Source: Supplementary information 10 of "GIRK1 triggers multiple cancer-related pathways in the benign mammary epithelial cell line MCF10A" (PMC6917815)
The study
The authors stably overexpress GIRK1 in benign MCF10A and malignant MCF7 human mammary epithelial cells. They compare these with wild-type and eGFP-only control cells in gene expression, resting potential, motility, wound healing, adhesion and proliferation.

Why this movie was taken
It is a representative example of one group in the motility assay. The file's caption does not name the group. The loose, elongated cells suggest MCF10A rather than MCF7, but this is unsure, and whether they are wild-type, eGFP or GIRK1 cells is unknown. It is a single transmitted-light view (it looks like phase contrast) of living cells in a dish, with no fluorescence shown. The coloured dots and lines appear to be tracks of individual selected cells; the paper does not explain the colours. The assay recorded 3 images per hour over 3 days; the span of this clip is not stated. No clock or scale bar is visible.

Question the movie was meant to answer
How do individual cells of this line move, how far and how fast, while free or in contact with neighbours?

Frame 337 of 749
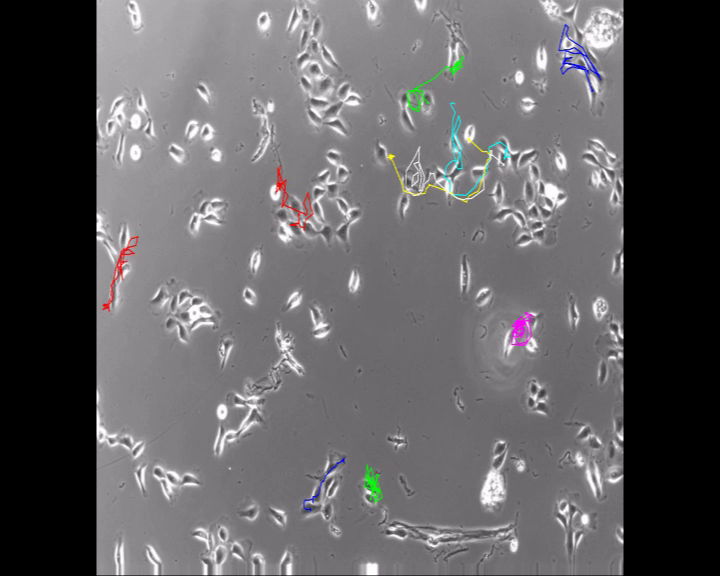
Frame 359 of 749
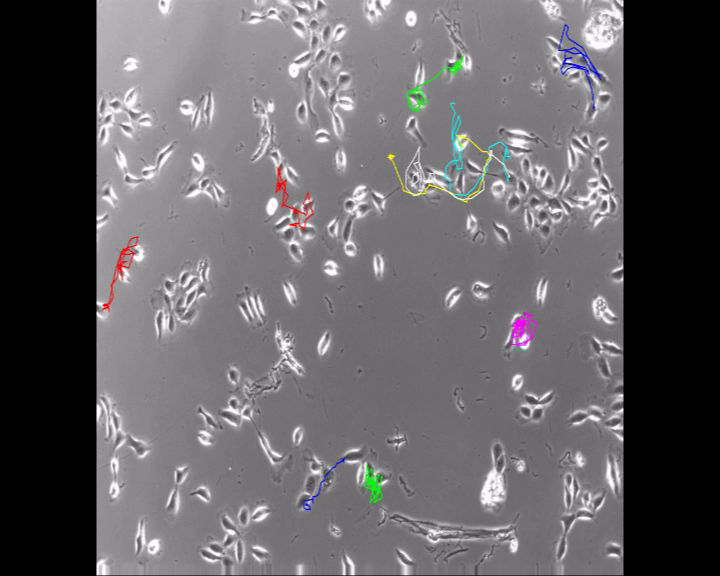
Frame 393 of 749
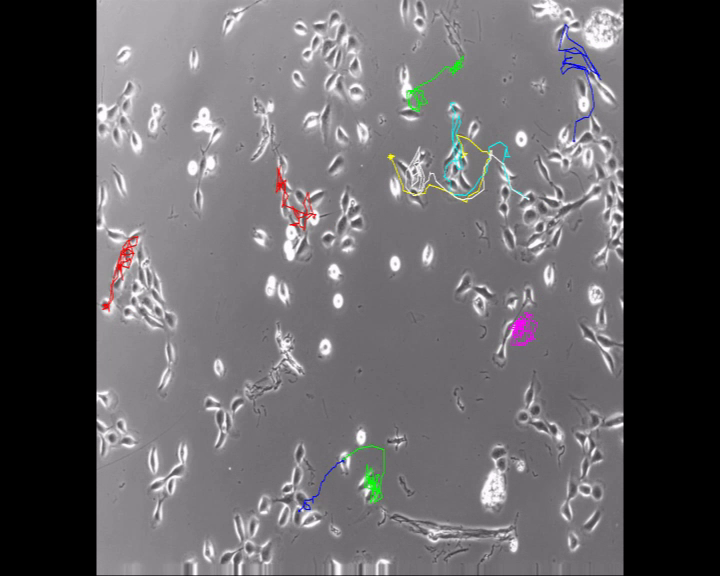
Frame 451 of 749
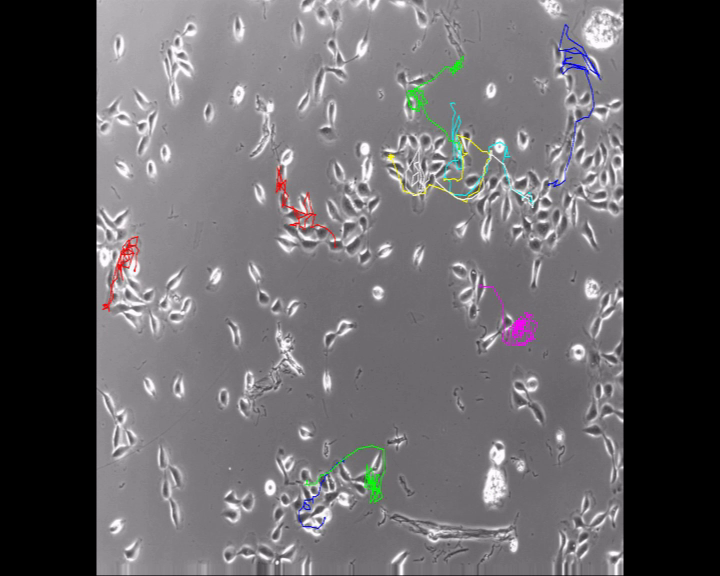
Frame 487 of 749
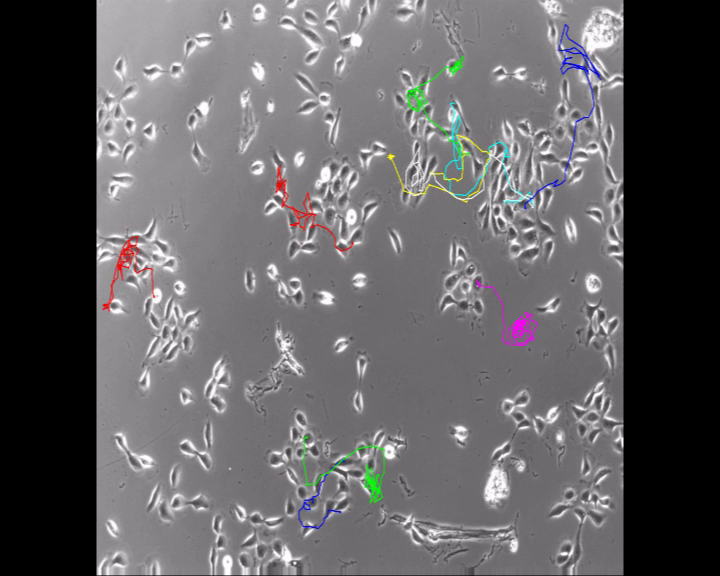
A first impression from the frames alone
Long-confined marked cells switch to directed runs within one shared time window. Six marked cells that had stayed in small patches all make their main excursion in the same window. The upper-right shuttling cell leaves at about 359, the cell above the lower debris by 382-393, the ring-track cell by about 425-446, the turning-pair cell by about 446, the central-left cell by about 446-487 and the left-edge cell by about 467-487. Most were not touching each other. The notes treat each as a local event, such as release from rotation or a division. The near-coincidence suggests a field-wide change as well: conditioned medium, matrix deposition, a density threshold, a cell-cycle cohort or a handling event. Several tracks also lengthen little after about 651, so the mobile period may be bounded. Caveats: few cells were selected, onset was judged by eye, and tracks may swap cells at divisions.

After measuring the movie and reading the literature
Marked breast cells leave at scattered times
Only two of nine marked cells first left their patch in the proposed shared window, so there is no common start; lone unmarked cells do seem to shift position more as the recording goes on, but floating cells were not excluded as a cause.

Marked mammary epithelial cells in this dish jiggle, rotate or shuttle over small patches, and later some travel far. The first reader saw six leave between frames 337 and 487 and proposed a field-wide change.

The excursions exist, but the shared start does not hold. Of nine tracks recovered from the overlay, two (lower green, magenta) first pass 40 px from their start in that window; seven passed it earlier, including four of the reader's six. Five of the six do reach new distance in the window, but only one makes its largest outward run there; four do so after 541. Shifting tracks independently gives weak clustering of newly explored ground for all nine (p=0.07), none for outward distance (p=0.42), and p=0.011 for the chosen six. The six and the window were picked from these same tracks, so the last value overstates the case.

In the two clearest cases leaving looks local. Lower green and magenta depart when other cells are at the patch, and cells remain there afterwards, so which cell the track follows is uncertain. Centre red and left red leave within groups.

Does the whole field change? Perhaps, gradually. Tests needed but not run come first: I did not exclude floating or rounded cells from the lone cells, or follow the same unmarked cells throughout. With that limit, the part of a lone cell's area still covered in the next image falls from 0.56 to 0.28 by frame 271, mostly before the window. Loose-linked displacement rises from 8 to 23 px by 199 and is flat through the window. A rise also appears in both other motility movies measured, at different times; in MOESM8 overlap first goes the other way, up to 0.81. Against it, ground newly covered by the nine marked cells barely grows, and strict linking gives a small or unsustained rise. I put a real change in attached cells at about even odds. Debris does not jump, so stage disturbance is unlikely; medium, matrix and temperature are untested.

The paper's Figures 4 to 7 show trajectories, averages and single-cell velocities, without a common switch or population time course. Its Methods use median displacement to set where crowding limits movement. Supplementary information 2 was not read. The nearest known result is confinement of MDCK cells by their own footprints, with more movement on conditioned substrate (PMC8257581). What remains new is only the possible gradual timing here, and its cause is inference.

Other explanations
1. Synchronous switch at 337-487 from a handling event or signal (about 5%). For: minimum overlap at 399-463; long linked runs 0.20-0.27 in 313-541 versus about 0.13 before. Against: 7 of 9 first exits earlier, no stage jump.
2. Chance plus selection, with no real mobility change (about 25%). For: p=0.07 and 0.42 for nine, flat new ground of marked cells. Against: 3 of 3 motility movies show a rise by two measures.
3. Apparent rise from changed composition or false links: floating and rounded cells enter the lone class, or dense fields cause wrong links (about 20%). For: many bright isolated bodies late; 0.61 of lone cells 'gone' in one image at 399-463. Against: rounded objects per cell stay 0.026-0.052 by bin in the main movie. Not tested within the lone class.
4. Division cohort as common cause (about 5%). For: rounded fraction touches 0.08 near 327. Against: noisy single images.
5. Track identity doubt at contact or division (about 30% for at least one of six; not exclusive). For: other cells remain on the green and magenta patches after the track leaves.
6. Footprint attraction (not exclusive, untested): fits shuttling and known MDCK behaviour.

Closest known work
PMC8257581 (opened), nearest: isolated MDCK cells oscillate within visited ground, extend it slowly, and move faster and farther on substrate conditioned by other cells. Same: long confinement, shuttling, later spreading. Differs: MDCK on micropatterns, mostly mitomycin-treated; here proliferating human mammary cells in a plain dish, no footprint measured. Left as new: only the gradual timing in this assay, itself uncertain.
PMC6917815 (source, opened): same assay; no early rise in the passages read.
PMC4983040 (opened): same kind of GIRK1 motility assay in MCF-7 over 72 h; flower plots and mean velocities, no timing of departures in passages read.
PMC10160022 (opened): MCF10A live imaging, state distributions shift over hours under ligands; not escape from confinement.
PMC8378843 (search excerpt only): migration from lung cancer spheroids starts 4-16 h after seeding; different system.

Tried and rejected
Tip-following of tracks stuck on retraced lines; replaced by first-appearance maps, which cannot see movement over already coloured ground. Cyan's 394 px was blue contamination, 127 px after correction. Loose linking risks false links; strict linking discards fast cells and disagrees on the size of the rise. The late MOESM9 overlap of 0.98 comes from 9-10 objects that may be debris in the sheet, so it is not used as a control; the fall in linked displacement there (28 to 5 px) matches visible sheet formation. An earlier idea that denser fields mobilise sooner is dropped: it rests on three movies and depends on counting by file frame or by image. Image interval is uncertain: 104 images here, 106 in MOESM8, 217 in MOESM9, so this clip is about 35 h at 20 min or a thinned 72 h; no hours are given. Not run: attached-only lone cells, division-resolved tracks, MOESM5.

